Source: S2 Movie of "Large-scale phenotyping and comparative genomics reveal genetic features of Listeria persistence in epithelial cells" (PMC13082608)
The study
The authors infect human placental trophoblast JEG-3 cells with many Listeria monocytogenes strains, compare how they live inside the cells, and look for bacterial genes that explain differences between strains.

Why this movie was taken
It shows a strain carrying an amino-acid change (L188S) in FolP, a folate biosynthesis enzyme, in the EGDe-∆inlA background; S1 Movie is the EGDe-∆inlA control. Bacteria express RFP; the JEG-3 cells stably express LifeAct-GFP, which labels F-actin. The display colours appear to be swapped: bacteria seem to be shown in green and actin in red, so yellow would be overlap of the two. This is inferred from the frames and a still figure in the paper, not stated for the movie. Single panel; seven Z-planes spanning 7 µm, one image every 25 s, 57 frames; printed clock (min:s) 00:00 to 23:20. Time after infection is not stated. The printed scale bar is 10 µm (the caption says 20 µm).

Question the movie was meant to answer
How do the mutant bacteria associate with host actin, and whether and how do they move inside the cells?

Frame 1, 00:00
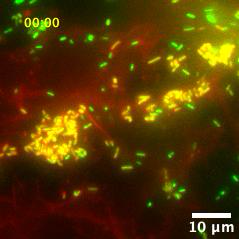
JEG-3 trophoblasts are carrying a heavy load of *Listeria*, and the bacteria fall into two states: those wrapped in host F-actin and those with little or none. In well-studied infections, *Listeria* escapes its entry vacuole using listeriolysin O, and its surface protein ActA then recruits Arp2/3 to polymerise host actin. The actin first forms a cloud around the bacterium, then a polarised comet tail that pushes it through the cytosol and into neighbouring cells. In other epithelial infections, bacteria can later lose ActA and settle in vacuoles. This strain carries an altered FolP, the dihydropteroate synthase of folate synthesis, and the movie asks whether its bacteria still gather actin and move.

Here, packed groups of rods, the largest about 15 µm across, overlap strongly with LifeAct, often along the outlines of individual cells. These are probably cytosolic microcolonies that grew in place, with actin all around each rod. Scattered single rods and pairs show mostly bacterial signal; they could be in vacuoles, lack active ActA, or lie outside the cells. A small ring of actin-poor bacteria beside the large cluster might line a vacuole. Clear comet tails are scarce: one straight actin strand leaves that cluster, but it could be a host bundle. A still frame cannot show motility.

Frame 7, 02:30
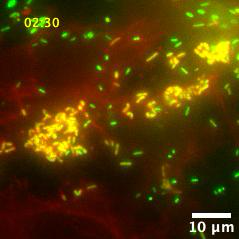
The actin-coated *Listeria* are held in place, while the mobile ones carry little or no detectable actin, the reverse of what comet-tail propulsion would give. The packed microcolonies and isolated LifeAct-rich rods keep their arrangement, apart from a shared shift of up to about 1 µm that may be host or stage movement, so their actin is probably a roughly symmetric coat or cage that produces no net push.

Actin-poor rods instead turn from frame to frame, and those near the small branched actin-positive group spread apart. Such wobbling fits passive motion in vacuoles, in fluid cytosol or outside the cells. Two rods behave differently. A bright one leaves a small actin-rich cluster and travels about 11 µm in two minutes, fairly straight, at a steady 0.1 µm/s and without a visible tail. A fainter one follows a curved path of similar length past the elongated coated rods. The steady run suggests directed transport, perhaps of a vacuole along microtubules, though flow or a tail too faint to detect remains possible.

No bacterium advances along the straight actin strand, which fades gradually, favouring a host bundle. The actin-poor ring loses its open shape, weakening the vacuole-lining idea.

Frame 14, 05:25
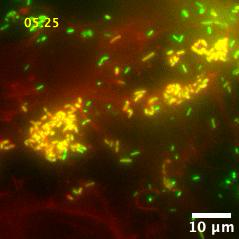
Host actin now propels at least one *Listeria*, although most bacteria stay either actin-coated and still or actin-poor and wandering. Beside the small branched group, curved LifeAct tails more than 10 µm long appear at 03:20 and again at 05:25. The later tail starts next to the group, loops almost fully round and points at a faint rod just beyond its front end. If that rod set off after the previous image, it covered roughly 18 µm in 25 s, about 0.7 µm/s; tail-driven *Listeria* in HeLa cells average about 0.3 µm/s, or 0.6 µm/s when lamellipodin is depleted [PMC4534642]. Polarised, probably ActA-driven, assembly explains this best. The short gap between tail and rod fits labels imaged a few seconds apart. The first tail is almost gone after one or two images, so runs like this are easily missed at 25 s intervals.

Coated microcolonies keep their arrangement, with a clearer gap inside the largest. One elongated LifeAct-positive rod slides only about 1 µm. The bright tailless traveller continues at about 0.1 µm/s to the edge of the largest microcolony. Some actin-poor rods move as pairs, either sister cells still touching or bacteria sharing a vacuole.

The LifeAct-positive strand of the branched group lengthens and curls without moving a bacterium.

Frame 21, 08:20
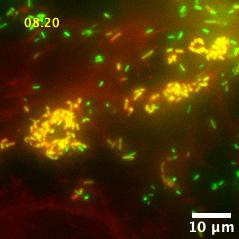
The actin-propelled run goes on briefly at the start of this interval. At 05:50 the looped LifeAct tail has gone, and a new stretch of about 7-9 µm lies farther along the same path; by the next image it has vanished too. The structure advanced and dissolved behind itself, as a comet tail does and a fixed ruffle would not. Its bacterium is no longer resolved and probably left the imaged depth. The curled, beaded strand, in contrast, persists, and rods at both its ends hardly advance.

An actin-poor rod leaves the edge of the largest microcolony and reaches the small three-rod group about 12 µm away, dimming on the way and showing no tail. It may be the rod that arrived at that edge earlier, carried by microtubule motors or by flow; identity is not certain. Elsewhere, near the field margin, a LifeAct-positive rod advances about 6 µm in just over a minute beside a faint actin strand. Its extra actin lies ahead rather than behind, so tail thrust is not shown.

Other actin-poor rods regroup: the end-to-end pair folds into a compact cluster, while the V-shaped pair comes apart, which argues against a lasting division link there. Most coated bacteria stay put relative to their neighbours, although the gap inside the largest microcolony widens slightly.

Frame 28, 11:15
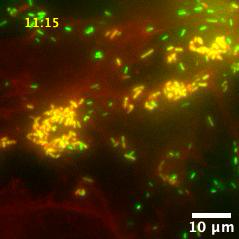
One *Listeria* now crosses the field on an unmistakable actin comet tail. At 09:35 a rod enters from outside the field with a curved LifeAct tail behind it. By 10:25 it has covered about 29 µm, roughly 0.6 µm/s, passing the scattered rods and approaching the far microcolony; at 10:50 only the end of the tail remains near the field margin. Each stretch of tail is more than 10 µm long and nearly gone within 50 s, so actin assembles at the bacterium and quickly disassembles behind it. The coated rods beside its route are not carried along.

Tailless movement continues as well. The rod beside the small three-rod group leaves and covers about 10 µm in two minutes with a nearly constant heading and no LifeAct tail. Another actin-poor rod a few micrometres away mostly jiggles, which weakens bulk flow and favours individual transport, perhaps of a vacuole on microtubules; flow at another depth remains possible. The LifeAct-positive rod near the field margin advances another 4 µm.

The folded actin-poor pair splits and partly regroups. Coated microcolonies stay anchored but are not rigid: the gap in the largest opens on one side, and a smaller ring loosens into a hook. The curled actin strand persists and still propels nothing.

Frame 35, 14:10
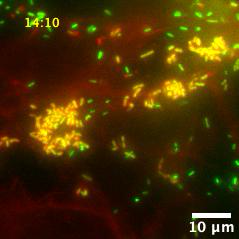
Most coated *Listeria* remain lodged in the host and probably move with it. The largest microcolony and the coated rods on its far side shift together by about 0.5 µm, largely keeping their arrangement, while the round microcolony shifts slightly the opposite way. Gentle deformation of the host cells explains this better than actin thrust from individual bacteria.

Host actin also flares for a moment between the far microcolony and the coated rods beside the round one. A short LifeAct streak at 12:55 is followed at 13:20 by a curved band more than 10 µm long, which has largely gone by the next image. Its length, curve and brief life resemble a comet tail, but no leading bacterium is resolved, so this is only probable.

Actin-poor rods mainly turn and jiggle. At the upper end of the curled actin strand, two rods swing together through roughly a right angle in under three minutes, as sisters still touching or partners in one vacuole would. The strand persists without pushing them. An actin-poor rod also emerges from the edge of a small coated cluster but stops beside it.

Late on, two compact LifeAct patches appear near actin-poor rods. One holds no visible bacterium and is probably a ruffle or protrusion; the other lies against a faint LifeAct-positive rod that has crept about 4 µm. Neither forms a trailing tail.

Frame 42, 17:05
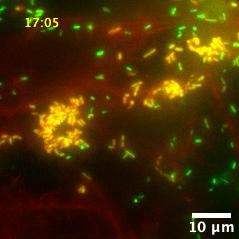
One actin-poor rod leaves its companions without visible help from actin. At the upper end of the curled strand, the rotating pair resolves into a short chain of about three rods. A bright rod then appears beside the pair and moves roughly 4 µm farther away in about a minute, slowing to a near stop beside a fainter bacterium. No LifeAct tail follows it. It probably came from the chain, by sister separation or exit from a shared vacuole, though arrival from another depth remains possible. A short run that stalls fits intermittent vacuole transport, but brief diffusion could also explain it.

The two earlier compact LifeAct patches fade, one at once and the bacteria-free one within about two minutes, without forming tails; the bacteria-free one was therefore probably a transient ruffle or protrusion. One small actin-rich cluster becomes an elongated, LifeAct-dominated streak but does not advance.

In the largest microcolony, the outer edge moves inward about 1 µm while a nearby coated rod barely moves, and the gap persists. The colony is therefore deforming locally as well as shifting with its host.

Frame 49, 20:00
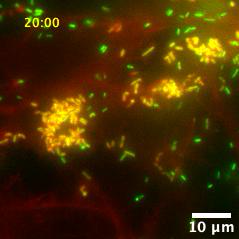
One *Listeria* advances ahead of a trailing band of host actin, while most others stay in their two states. From 18:45 to 20:00 a faint rod near the round microcolony covers about 8 µm, roughly 0.1 µm/s, toward the coated rods beside it. By 19:35 and 20:00 a weak LifeAct band of about 5-6 µm lies along the path it has just left and moves up behind it. This fits a slow comet tail; *Listeria* average about 0.07-0.09 µm/s in cell extract [PMC2699634]. The tail is dim, so other slow runs could go undetected.

Host cells deform and carry the coated bacteria along. The largest microcolony shifts by roughly 0.5 µm, and its internal gap narrows. The round and far microcolonies drift slightly toward it, so host contraction or cortical flow is more likely than thrust from individual coated bacteria.

The LifeAct-dominated streak folds into a compact, looped cluster in place and is probably coated rods rearranging, not a tail.

Among actin-poor bacteria, one side-by-side pair turns as a unit and moves only about 1 µm. Nearby, a single body resolves into two rods about 1.5 µm apart, which both dim, perhaps by leaving the imaged depth; recent division or a loose shared vacuole could explain this. The curled strand persists without moving.

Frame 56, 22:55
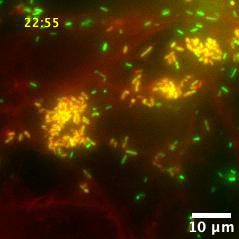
Host deformation now carries the coated *Listeria* farther than before. The largest microcolony, the coated group outside it and the V-shaped group on its other side all shift together, the microcolony by about 1 µm. The round and far microcolonies edge slightly toward them, which supports host contraction or cortical flow over individual actin thrust.

The slow tail that trailed a rod toward the round microcolony fades by 20:50, as its bacterium merges with the coated rods there. A compact LifeAct-rich patch then forms among those rods and lasts over a minute. This could be local ActA-driven assembly or a host ruffle, but no bacterium has advanced from it. Brief LifeAct patches also flare at separate places around the largest microcolony at 21:15, 21:40 and 22:05. They could mark a fast bacterium hidden by the colony's glare or unrelated host ruffles, since no leading rod is resolved.

An actin-poor rod beside another LifeAct patch moves about 3 µm in under a minute and stalls; the faint patch stays behind, so it is not a trailing tail. The two dim rods that had separated now lie nearly end to end, as linked sisters or vacuole partners might. Elsewhere, scattered actin-poor rods give way to a tight, actin-poor cluster, through gathering or arrival from another depth.

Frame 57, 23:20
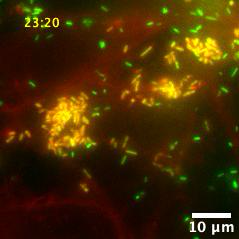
Coated *Listeria* stay lodged in the host while actin-poor ones jostle, right to the movie's end. In these last 25 s the large microcolonies barely move. The LifeAct-rich patch beside the round microcolony persists without launching a bacterium, so a local ruffle or uneven coat is more likely than a working tail.

At the upper end of the curled strand, a rod now lies about 2 µm away while the strand stays behind. If it is the same rod, the two were only loosely associated. The tight actin-poor cluster is already loosening: its brightest rod turns through a large angle and shifts about 1.5 µm, which argues against firm attachment or one tight vacuole.

Over 23 minutes, then, these bacteria gather actin, and a few turn it into comet-tail motility, but most coated ones do not move under their own power. Symmetric coats and crowding probably limit their thrust. The altered FolP does not abolish actin propulsion; whether it makes propulsion rarer needs matched, quantified controls.

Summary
*Listeria* in these JEG-3 trophoblasts mostly live in two states over 23 minutes. Packed microcolonies and some single rods overlap with LifeAct along their whole bodies, which fits actin-coated bacteria in the cytosol; ActA probably recruits that actin. Their coats look roughly symmetric and give no clear thrust. Actin-poor rods, whether in vacuoles, free in cytosol or outside the cells, mostly turn and jiggle, although a few travel about 10 µm in two minutes without a visible tail.

A small minority use comet tails. Curved LifeAct tails flash beside a small branched group at 03:20 and 05:25-05:50. One rod crosses the field from 09:35, covering about 29 µm by 10:25, roughly 0.6 µm/s. A slower rod trails weak actin from 19:10 to 20:00, at about 0.1 µm/s. A curved band at 13:20 is probably another tail.

A strand beside the branched group lengthened and curled by 05:25 and persisted. A gap in the largest microcolony became clearer by 05:25, opened to one side by 11:15 and narrowed by 20:00. From about 11:15 onward, the coated microcolonies drew together.

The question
Largely answered for this field. FolP L188S bacteria associate with host actin, and bright actin-poor rods in the same frames argue against simple signal bleed-through. They move in at least two ways: rare, fast runs on actin tails, and slower directed runs without a visible tail, whose mechanism is unresolved. Most coated bacteria only shift with their neighbours. The altered FolP therefore does not abolish actin propulsion.

The EGDe-∆inlA control movie shows more of it: brief LifeAct streaks at least 8 µm long appear in roughly 70-90% of its images, against about 12-16% here. That suggests fewer tails with L188S, but it compares one field each, with brighter host actin in the control and glare around the microcolonies here, and infection time is unknown. It needs counting over many cells. Fast or dim tails between images 25 s apart are also missed.

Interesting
First, the microcolonies converge. The largest moves about 3 µm toward the far one, and the far one about 2 µm back, mostly after 08:20. Stage drift cannot produce opposite movements, so host contraction is likely (moderately sure), though illumination stress could cause it. Myosin inhibition, membrane labelling and lower light exposure would test this.

Second, the tailless runs could be vacuoles carried by microtubule motors (low confidence). In cultured trophoblasts, *Listeria* can stop making ActA and settle in vacuoles over several days [PMC5708623]. Nocodazole, a LAMP1 marker and faster imaging would separate transport from flow or faint tails; an outside-only antibody stain would identify extracellular bacteria.

Third, the curled strand stays visible from 05:25 to 23:20, whereas the moving tails here fade within 25-50 s. It may be a stable host bundle or protrusion, or a stalled tail with continuing assembly (moderately sure it is not an ordinary tail). LifeAct photobleaching recovery, with Arp2/3 and fascin labelling, could distinguish these.

